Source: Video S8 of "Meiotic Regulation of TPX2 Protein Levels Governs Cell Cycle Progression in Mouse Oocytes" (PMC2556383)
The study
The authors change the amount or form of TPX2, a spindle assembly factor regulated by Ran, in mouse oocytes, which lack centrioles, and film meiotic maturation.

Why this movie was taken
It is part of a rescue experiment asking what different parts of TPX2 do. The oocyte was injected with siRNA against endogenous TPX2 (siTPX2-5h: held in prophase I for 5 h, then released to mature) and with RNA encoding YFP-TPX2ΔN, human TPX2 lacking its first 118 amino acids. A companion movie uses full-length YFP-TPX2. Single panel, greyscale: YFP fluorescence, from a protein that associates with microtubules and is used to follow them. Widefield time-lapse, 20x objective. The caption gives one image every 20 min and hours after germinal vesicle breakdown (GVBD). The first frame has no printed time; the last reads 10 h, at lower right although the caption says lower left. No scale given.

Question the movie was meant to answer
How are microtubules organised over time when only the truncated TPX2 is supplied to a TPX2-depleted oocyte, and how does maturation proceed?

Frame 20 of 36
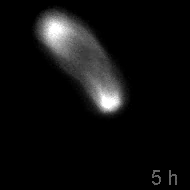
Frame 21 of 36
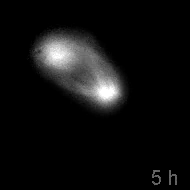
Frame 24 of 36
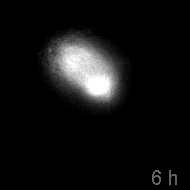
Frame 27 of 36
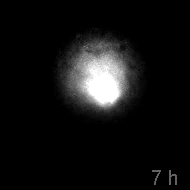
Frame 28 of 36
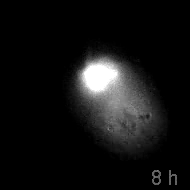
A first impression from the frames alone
The tumble is hinged on one pole, not on the spindle centre. Frames show that between about 5 h and 8 h one bright pole stays in nearly the same part of the field, while the other half of the spindle goes from one side of it, through a superimposed view, to the opposite side. By eye the midpoint of the array shifts by roughly three quarters of a germinal-vesicle width, much more than the near pole shifts. An object turning freely about its centre would move both poles equally. Inference: one pole may be held, for example by an actin or vesicle network, by cytoplasmic microtubules or by nearby cortex, while the other is pulled over. Rolling of the whole oocyte could mimic this only if its rotation axis passed near that pole. Pole identity through the overlap (frames 27-28) is not proven.

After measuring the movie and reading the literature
Spindle tips on end; pole hinge unproven
In one mouse oocyte the spindle tips until it is seen nearly end-on and then lies down again about 21 µm away, but whether it hinged on one pole depends on guessing which pole is which across a single 20-minute gap, and an untreated-type control spindle also keeps its inner pole near the cell centre.

The test that would decide this finding, following each pole through the end-on view with oocyte rolling subtracted, cannot be run on this movie. What follows concerns one oocyte and one event.

A meiosis I spindle in a mouse oocyte forms near the cell centre and moves toward the cortex, so one pole naturally stays near the middle while the other travels. The first reader saw this TPX2ΔN spindle turn over between about 5 and 8 h and proposed a hinge at one pole.

The tilt is real. Pole separation in the image falls from 103 px at frame 19 to 33 px at frame 24, the outline is round at frame 27, and two poles 81 px apart reappear at frame 29. For a 35 µm rod, consistent with the paper's 36±5 µm, this is a tilt to nearly end-on. A bright mass stays near one place and the midpoint shifts 21 µm.

The hinge is unproven. If the bright mass is the same pole throughout, the stillest point is near it (s=0.12; RMS 1.6 µm, against 6.0 at the midpoint), and before the tumble, in frames 7-19, it is at the pole. If the poles exchange roles between frames 27 and 28, both move about equally (22 and 19 µm) and there is no hinge. The swap needs shorter sideways steps and less rotation, but a change of which end is in focus. In frames 20-24, where identity is safe, the pivot is a third of the way along and the near pole moves more than the midpoint (2.2 vs 1.2 µm).

Other movies weaken the case for anything special. In control S3, the inner pole stays within 7.3 µm of the cell centre while the outer pole reaches about 31 µm. Off-centre pivots fit best in both movies measured, though only slightly better than the midpoint: S3 3.7 vs 4.4 µm, S7 4.3 vs 4.5 µm; in S7 the midpoint is stiller than the pole. None of five other movies shows the tumble. In S8 the near pole lies 3.4-7.5 µm from the old GV centre in frames 19-30, but 10 µm away just before. A turn about the oocyte centre would therefore look roughly hinged. S1 and S2 show little in-plane rolling, which speaks mildly against rolling but tests the wrong axis.

Fig 5B prints tilted views of this oocyte, and the text uses the movie for pole integrity. The nearest work I opened describes actin-driven migration with leading and trailing poles. No anchor, cause or effect of TPX2ΔN on tumbling was tested.

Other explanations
Probabilities here and above are exclusive and sum to 100%.
1. Poles swap roles at f27-28 (focus or depth change), no flip and no hinge (about 30%). FOR: smaller lateral steps, 8° of rotation, axis returns to nearly its old orientation (54° to 60°), with a 21 µm shift. AGAINST: needs the focused end to change, about a spindle length in depth, within 20 min. Smooth summed signal (638k to 662k) is weak evidence either way because of saturation and clipping.
2. One pole actively held while the other is pulled over, as the reader inferred (about 12%). FOR: still point near the pole over f20-29 if identity holds, and at it in f7-19. AGAINST: f20-24 pivot at one third, near pole moving more than midpoint; no actin, cortex or 3D data.
3. Spindle bending, shape change or field shift accounting for most of the motion (about 3%). A shift alone cannot foreshorten the spindle to a round outline.
Within the best explanation, whole-oocyte roll and spindle turning inside a still oocyte cannot be separated: granule matching in S8 gives peaks of 0.40-0.66 (background SD about 0.10-0.14) with none at f27-28 (0.05).

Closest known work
Nearest opened: PMC6959240 (passages): MI spindle migration in mouse oocytes pushed by FMN2-nucleated actin, with leading and trailing poles; the model includes spindle rotation. Same: the two halves behave unequally. Different: no reversal about one pole, no TPX2 change. Left as new here: only one oocyte whose spindle tilts end-on and back.
PMC2556383 (source, opened): same oocyte, tilted views printed without comment; no pole tracking found.
PMC8448345 (opened, passages): anaphase II spindle rotation by antagonistic RhoA/Cdc42-linked forces. Different: meiosis II, at the cortex.
PMC7341875 (opened, passages): for migration analysis kept only spindles lying horizontal and staying so, which implies others did not. Different: Nampt depletion, no hinge.
PMC3128265 (opened, searched words not found; abstract only): Spire and Formin-2 in spindle positioning.
Eight searches returned no title or opening about an MI spindle hinging on one pole; that is a limited search.

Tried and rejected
First granule cross-correlation gave zero-shift peaks of 0.77-0.95, most likely from the printed time stamp included in the mask; repeated with the stamp masked, these vanished and the result was uninformative. Faint-level display for an oocyte outline failed because background is clipped. S1/S2 rotation test is 2D only. S3 was scaled at 0.72 µm/px from an assumed oocyte diameter of about 75 µm and S7 at 0.645 µm/px from camera sampling, so micrometre values across movies are approximate; s values do not depend on scale. S3 frames near GVBD and after anaphase were left out of the pivot. Pole positions came from peak tracking; f25-28 far poles are halo centroids. S6 was refused by the limit.

